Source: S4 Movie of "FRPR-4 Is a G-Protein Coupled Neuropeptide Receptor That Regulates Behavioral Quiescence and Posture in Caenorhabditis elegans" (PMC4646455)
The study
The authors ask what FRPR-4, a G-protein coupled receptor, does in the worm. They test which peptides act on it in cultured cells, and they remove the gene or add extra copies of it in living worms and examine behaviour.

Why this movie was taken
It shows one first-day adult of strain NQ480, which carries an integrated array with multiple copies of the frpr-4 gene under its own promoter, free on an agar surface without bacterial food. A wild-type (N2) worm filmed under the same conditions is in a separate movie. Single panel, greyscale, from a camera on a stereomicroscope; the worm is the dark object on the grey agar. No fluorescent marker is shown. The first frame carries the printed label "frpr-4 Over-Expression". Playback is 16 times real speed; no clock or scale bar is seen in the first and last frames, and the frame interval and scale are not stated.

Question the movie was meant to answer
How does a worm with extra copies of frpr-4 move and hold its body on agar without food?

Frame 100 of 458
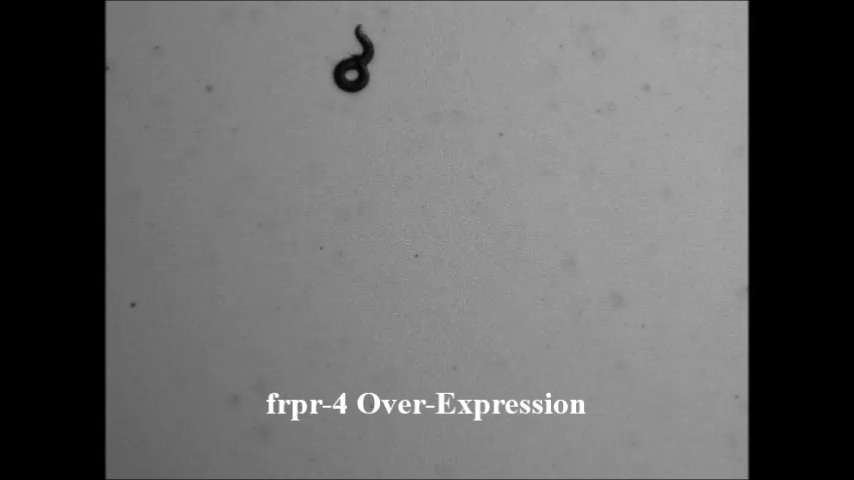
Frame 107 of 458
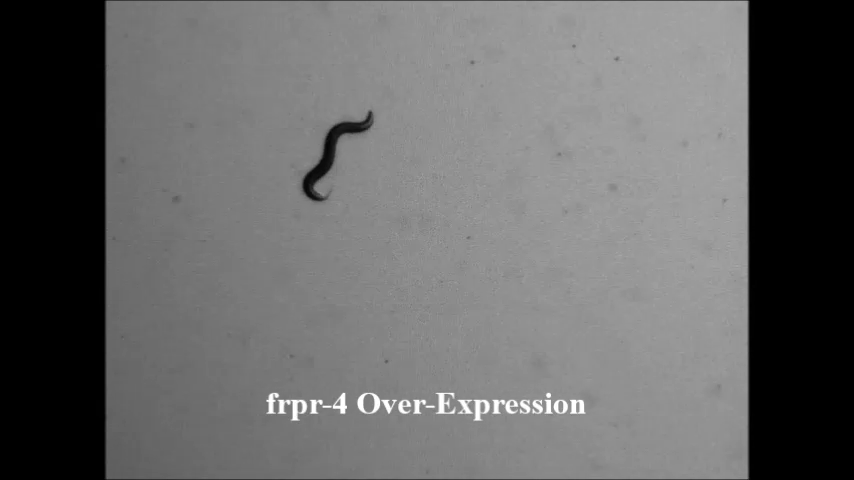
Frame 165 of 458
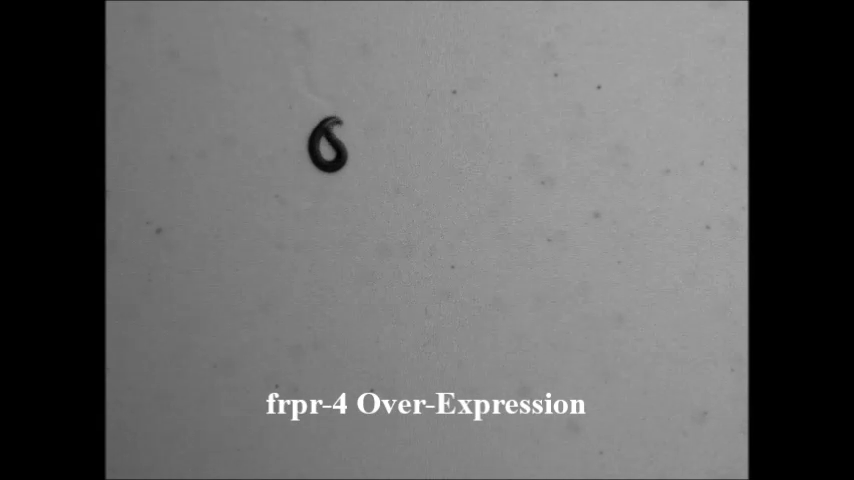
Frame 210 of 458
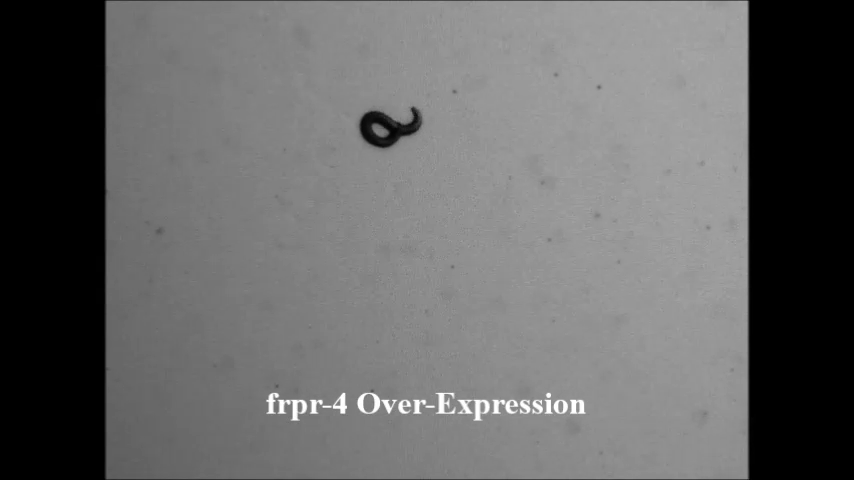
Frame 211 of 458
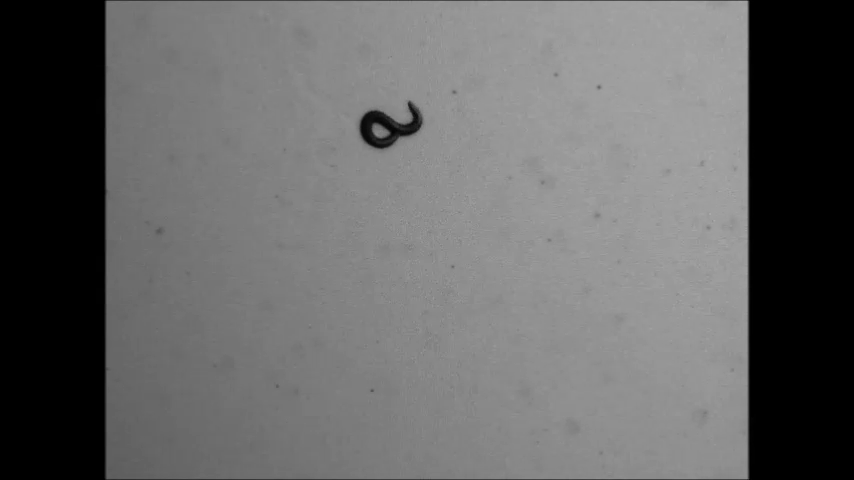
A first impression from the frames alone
The rings begin as tail-led backward bends, and the head then turns into a curve that is already there. In frames 66 and 183 the body is already a near-closed loop, made as the tail curled round during backward travel and met the withdrawing head. At frame 165 the tail closed a full ring across the neck with no head turn at all. By frames 79 and 196 the head lies inside the ring, bent the same way. In the usual omega turn (established knowledge) a head and neck bend makes the loop after a reversal. My inference is that these coils start as an overdeep backward wave, and the head bend continues the bend the trunk already holds. That would explain why all three rings close to one side without needing a ventral command. It would also put part of the FRPR-4 effect on backward, A-type motor output or posterior muscle.

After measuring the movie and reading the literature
Reversing worm's tail bend closes into a ring
In one worm with extra frpr-4 copies, three of three rings made during long backward crawls were started by the tail curling over, and in two of them the head then curled into the same curve; whether this is typical of such worms, and what causes it, is untested.

The tests that would decide this finding could not be run: many animals of this strain, the ventral side marked, and silencing of the neurons proposed as the cause. What follows concerns one worm.

A worm backing up sends bends from tail to head, and usually ends a long reversal with a deep bend made by the head, the omega turn (established knowledge). The first reader proposed that here the tail makes the ring and the head only joins it. The frames agree in three of three rings, from two reversal episodes. In the first, the tail curls round while the head is drawn under it; the head curls inside only at frames 74-77. In the second, the tail reaches the neck at 161-162 with no visible head turn and slides across as the head withdraws. The third repeats the first. Fitted centrelines give rear bends of 242, 213 and 250 degrees while the anterior is still straight or bent the other way. The tracker swapped the ends at 168; I overruled it by eye.

Some measurements go against a clean account. Before ring 1 the head had already hooked to the ring side (-215 at frame 58) and relaxed. Forward head bends reach 243 degrees. Comparison rear bends reach 193-195, so the excess is modest.

The comparison worms made head-led loops: one in wild type, three in flp-13(-);frpr-4(OE), two in the DVA-only worm. Only three of these followed reversals. In the two that were fitted, the rear bend stayed open and the head looped to the opposite side. The DVA-only loops involved no reversal, so they do not test DVA.

An overdeep backward bend is thus seen in this worm. The wider claim fails: bends alternate and only one side closes, so a side bias is still required. Rings close opposite to the head-led turns at 33-34 and 311, which hints at dorsal; the post-reversal head bend hints at ventral. The cause is untested.

The source paper, the only one I opened, reports deep bends, their dependence on flp-13 and the DVA result, and plots bend angle. Returned passages do not mention rings or reversals; the Fig 5 image and supplementary figures remain unopened. Deep bends with extended reversals are reported for twk-40 loss (search entry only). I rate this a new case of a known kind, of modest interest.

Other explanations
(1) Ordinary deep ventral omega turn after reversal, with a rear bend that happens to match: about 20%. For: the head curl inside rings 1 and 3, and the early head hook at 55-58. Against: the tail closes the ring, and ring 2 has no visible head turn. (2) Side, a separate question: rings close opposite to the head-led turn at 311 (+243) and to the head curl at 33-34 (by eye), suggesting dorsal if those are ventral; the post-reversal head bend in the rings suggests ventral. The vulva is not resolved; dorsal about 35%, open. (3) Peculiarity of this one animal or its handling: about 15%, not excluded. (4) Head-tail error: judged unlikely; tail tip visible at 27, 45-55, 144, 193-196, but the identity through 165-170 rests on my reading of overlapping strands, against the tracker's own label. (5) General tone or muscle effect: untested.

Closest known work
PMC4646455 is the only paper opened (by keyword). Same: same strain, deep body bends off food. Left as new: the tail-first order and one-sided closure of 3 rings in one worm. Not opened, seen only as search entries: PMC9049526, twk-40 loss gives deep curvature and extended backward locomotion, a similar pairing from a different gene; PMC5780044, A-class neurons drive backward locomotion; PMC3614513 and PMC6062986, tyramine and SER-2 deepen the ventral omega bend after reversal; PMC8363302, unc-4 in motor neurons. That unc-4 mutants coil on backing is recalled knowledge, a lead and not tested. Two searches do not establish absence from print.

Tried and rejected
A check returned nothing; the global threshold failed for main and S8 and was replaced by a median background. Tracker label after 168 overruled by eye. S5 fits at 250-260 (cost up to 23.6) and the main fit at 316 (cost 8.4) are not used; the S5 event is read by eye. S5 frames 326-346 first looked tail-led; close-up shows the head reaching the tail. Side could not be assigned to ventral or dorsal.

